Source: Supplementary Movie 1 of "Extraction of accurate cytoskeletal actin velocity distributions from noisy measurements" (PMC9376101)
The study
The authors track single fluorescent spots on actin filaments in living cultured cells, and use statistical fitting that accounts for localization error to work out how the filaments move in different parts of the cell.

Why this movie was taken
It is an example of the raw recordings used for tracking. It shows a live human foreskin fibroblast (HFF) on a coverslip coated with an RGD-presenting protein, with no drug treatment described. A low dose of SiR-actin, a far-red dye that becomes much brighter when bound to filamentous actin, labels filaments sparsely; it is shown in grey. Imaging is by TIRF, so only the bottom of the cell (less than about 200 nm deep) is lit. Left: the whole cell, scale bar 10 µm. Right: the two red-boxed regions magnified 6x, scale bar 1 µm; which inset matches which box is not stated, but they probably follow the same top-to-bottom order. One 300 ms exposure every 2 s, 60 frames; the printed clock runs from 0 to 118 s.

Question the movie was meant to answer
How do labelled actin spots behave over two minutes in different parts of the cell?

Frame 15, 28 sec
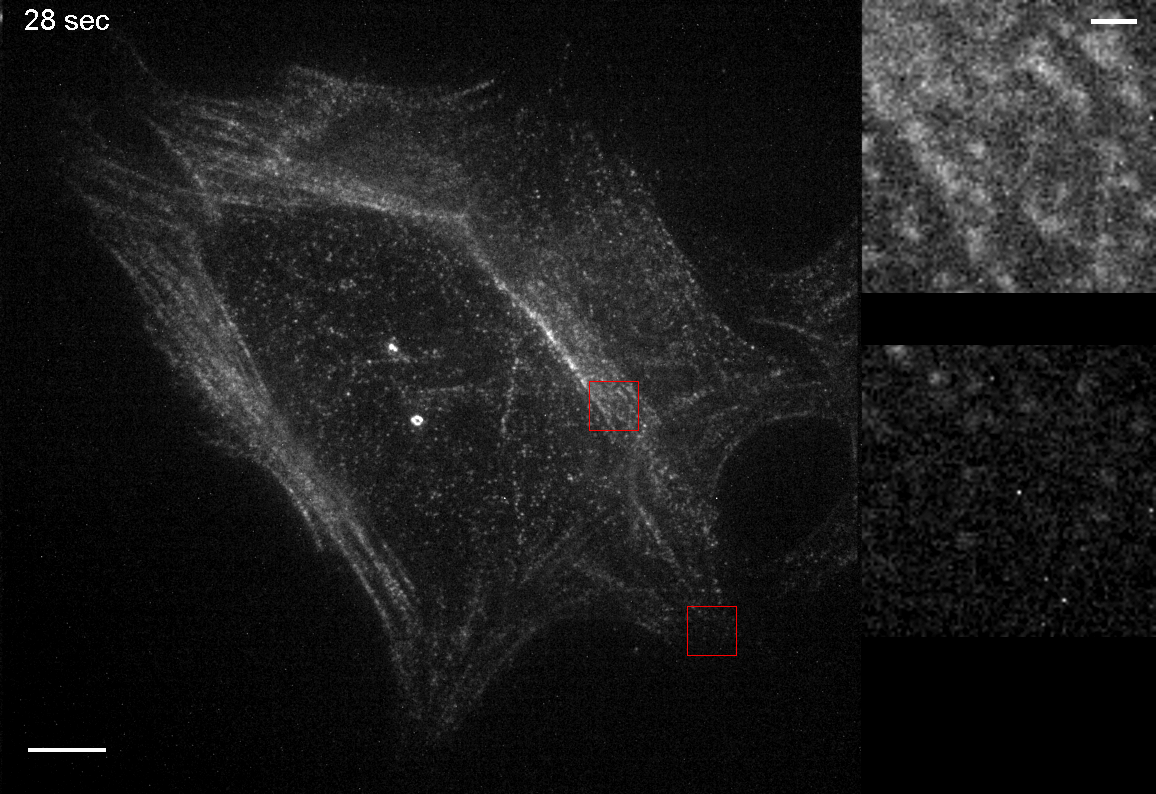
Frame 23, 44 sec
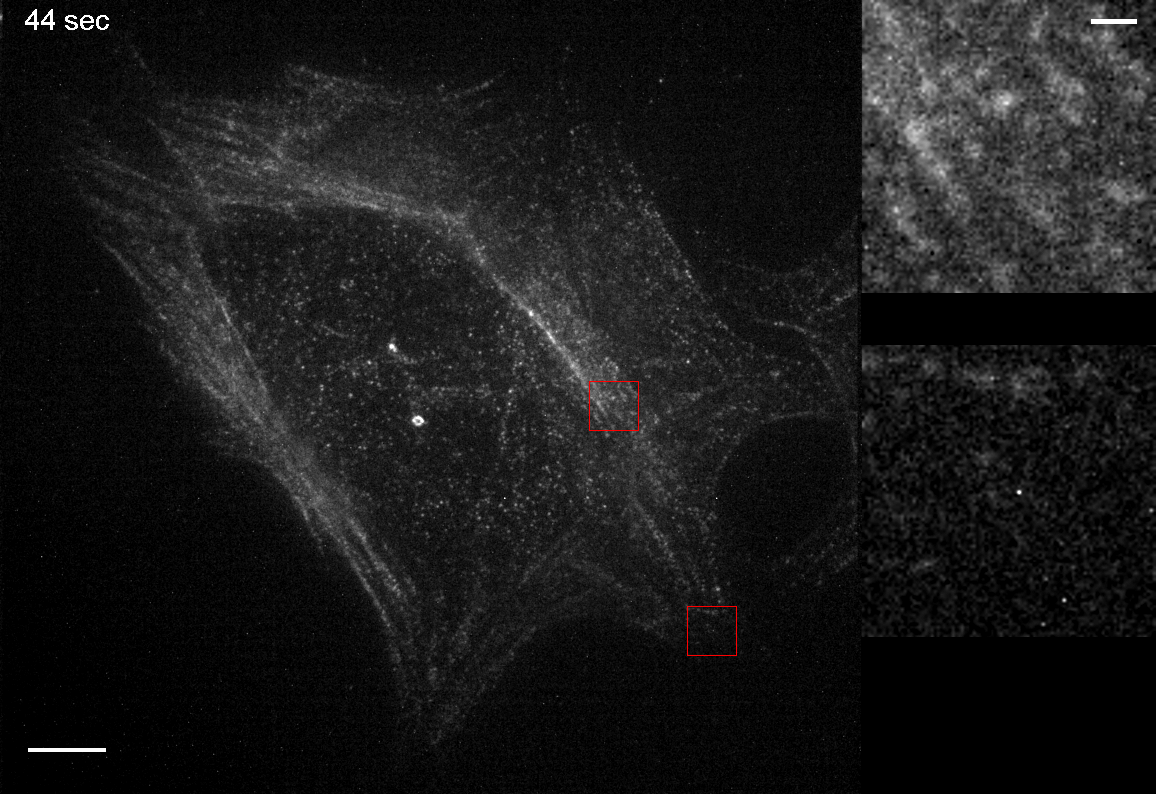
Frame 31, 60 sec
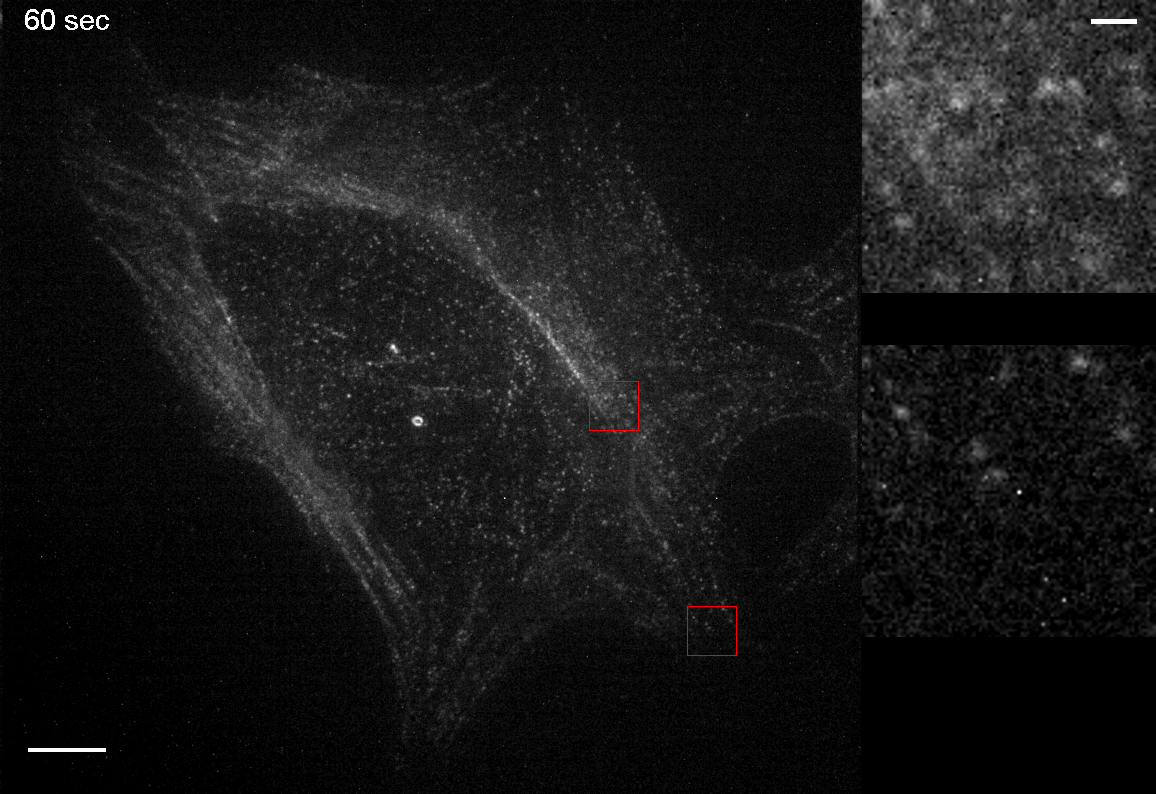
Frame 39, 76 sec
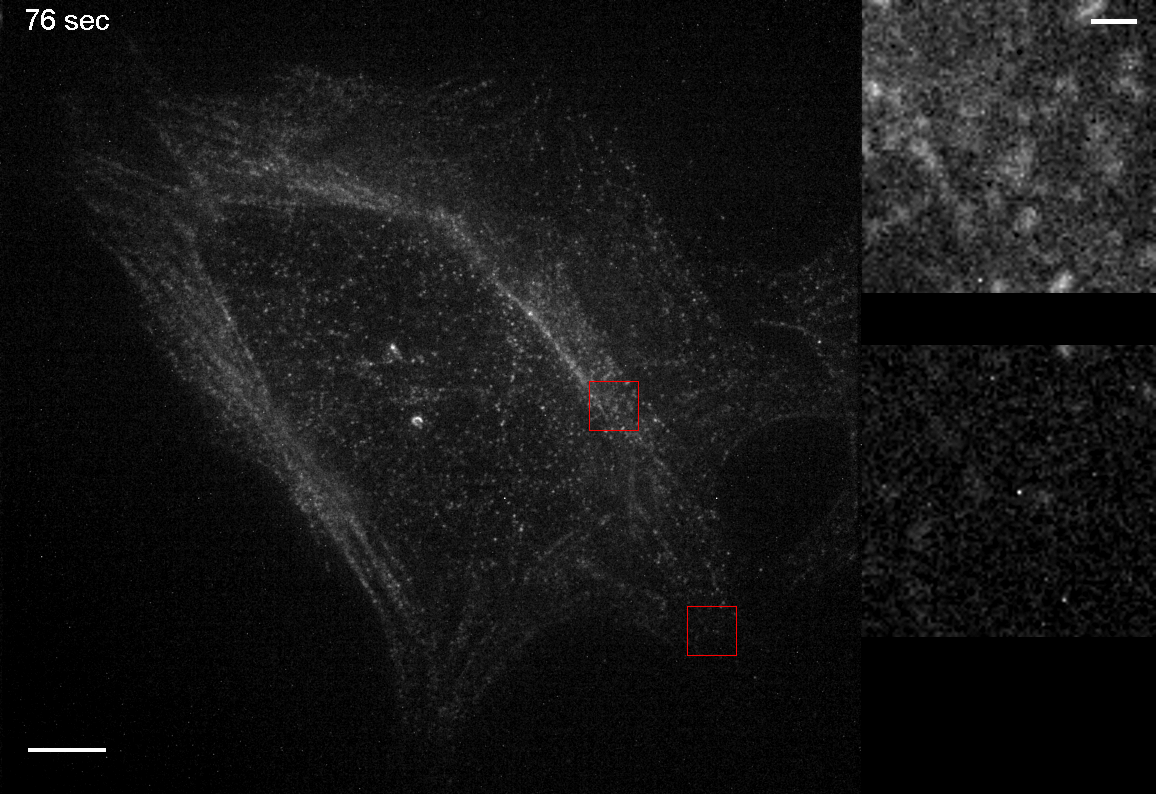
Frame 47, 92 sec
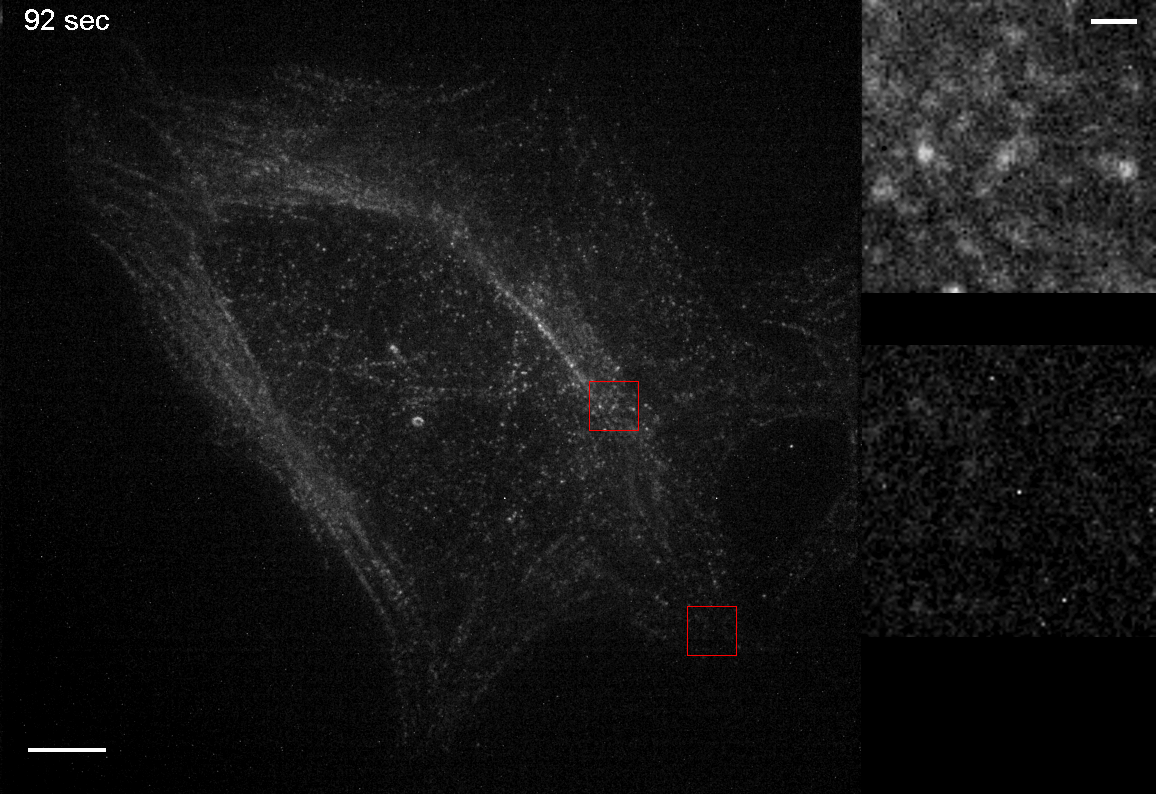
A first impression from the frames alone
A sharp bundle corner relaxes into a smooth arch as its outward spur disappears. Seen: the bundle keeps a sharp corner with a short outward spur until about 46-48 s. The corner is broad by 56-60 s and a smooth arch by 76 s, which lasts to 118 s. Its brightest part ends roughly 1 µm nearer the cell centre. Known: a kink in a tense cable needs a sideways pull, such as a linking fibre anchored at an adhesion. Inference: a side link or its adhesion may have let go spontaneously, without drug or laser. This is the only lasting change of architecture in the movie. Lifting from the TIRF layer or label loss could redraw the bend.

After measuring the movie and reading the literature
Bent actin bundle gradually rounds and shifts inward
In one untreated human fibroblast, a sharp corner in a large actin bundle shifted about 1.4 micrometres toward the cell centre and rounded off over roughly 70 seconds while a short side spur faded at the same time; ordinary remodelling and slow release of a side link both remain possible causes.

Cause is untested here: the movie has one actin label, one TIRF layer and one event. What follows is a measured change of shape in one corner of one fibroblast, with an inferred explanation.

Fibroblasts carry contractile actin bundles that are continually rebuilt. In this cell a large bundle turns sharply at the upper edge of the dim central area, with a short spur on the outer side of the turn. The first reader saw the corner soften and proposed that a side tether let go.

The change is real. The corner shifts about 1.4 µm toward the cell centre, even and odd frames agree within about 0.1 µm, and both its inner and outer edges move. A fixed bundle edge elsewhere stays within 0.06 µm, and simulated bleaching at the closest realistic grain gives only about 0.2 µm. Brightness passes from the outer to the inner side while the corner as a whole keeps pace with its arm, which argues against lifting out of the TIRF layer.

The timing differs from the report. In independent three-frame blocks, a ramp from 12 to 84 s or a sigmoid centred at 47 s describes the movement better than a step or a recoil with an abrupt onset. Followed with the moving corner, the spur fades steadily from the start and is lost in background by about 80 s. Spur loss and movement therefore coincide, and neither can be placed first.

Puncta tracks do not settle the cause. Across the left arm 42 of 60 tracks move inward, at 0.22 µm/min, but the first 40 s alone are not clearly above zero and centre controls show 0.12. Right-arm tracks show no inward flow. Corner tracks go inward in 22 of 31 cases, though only 3 of 6 in the first 20 s, and after 40 s they slide mainly along the left arm, away from the corner. All move more slowly than the bundle pattern. This leaves room for pulling along the arm, unequal turnover, or slow yielding of a link.

I favour ordinary remodelling at 0.50, because the course is gradual and the sequence resembles known biology: arcs flow inward, and dorsal-fibre parts projecting beyond them disassemble (PMC4714978). A yielding side link gets 0.27 and redrawing by turnover 0.17. The source paper shows the corner in Fig. 1a, but no figure or passage I read reports its change. Neither of the two other movies has a comparable corner. What remains new is one time course of one corner, of modest interest.

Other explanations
1. A tensed side link yields and the kink relaxes (first reader): 0.27. For: spur fade and corner movement coincide; the corner moves much more than either arm; from 40 s corner puncta slide along the left arm away from the corner, as a shortening cable would do. Against: gradual start, and ramp or sigmoid fits better than onset-exponential recoil. A sudden snap is disfavoured; slow slippage or dissolution of a link is not.
2. Unequal turnover or label exchange, so the pattern is redrawn with little transport: 0.17. For: puncta move at about 0.34 µm/min against 1.2 for the pattern; F-actin lifetime in stress fibres about 34 s and SiR-actin exchanges. Against: uniform bleaching alone fails at realistic grain; tracks linked within 2.5 px may miss fast puncta.
3. Lift from the TIRF layer or focus change: 0.05. Against: corner-to-arm brightness stable, inner side retained. No widefield, so not excluded.
4. Stage drift or display artefact: 0.01. The left-bundle inner edge stays within 0.06 µm; no spliced or repeated frames in the frame differences. A bright central blob moves up to 0.3 µm in y, and centre puncta drift 0.12 µm/min, much less than the corner.

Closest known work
Nearest: PMC4714978 (opened). In U2OS cells arcs flow centripetally and fuse, often at dorsal-fibre junctions, and dorsal-fibre regions extending beyond the arc disassemble (its Fig. 8B). Same: inward bundle, outward branch lost. Differs: U2OS, GFP-actin, long movies; no corner-displacement or angle trace in the passages read. What is left as new: only the time course of one corner and its spur in one HFF.
PMC7877910 (opened): restates this and gives dorsal-fibre flow of about 0.3 µm/min, along the fibre. Its own subject is cortical stress fibres.
PMC3749209 (opened): spontaneous local strain events and breaks in unperturbed fibroblasts, by thinning along a fibre with rapid retraction when it breaks. Closest precedent for spontaneous mechanical failure; the geometry and speed differ.
PMC5477492 (opened): elastic-like flow reversal along stress fibres after optogenetic RhoA activation; driven, not spontaneous.
Searches for side-branch cutting and network geometry gave nothing closer.

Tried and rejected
Withdrawn on re-check: that inward puncta flow precedes the change, and that movement precedes spur loss; the earlier left-arm figure projected along-fibre sliding onto the corner bisector. Rejected: step, straight line and abrupt-onset recoil as descriptions of the time course; bleaching alone at matched grain. Not usable: late ridge tracing, whole-pixel patch correlation, patch displacement maps that slide along or between fibres, fixed-box spur intensity. "Only lasting change of architecture in the movie" was not tested cleanly.

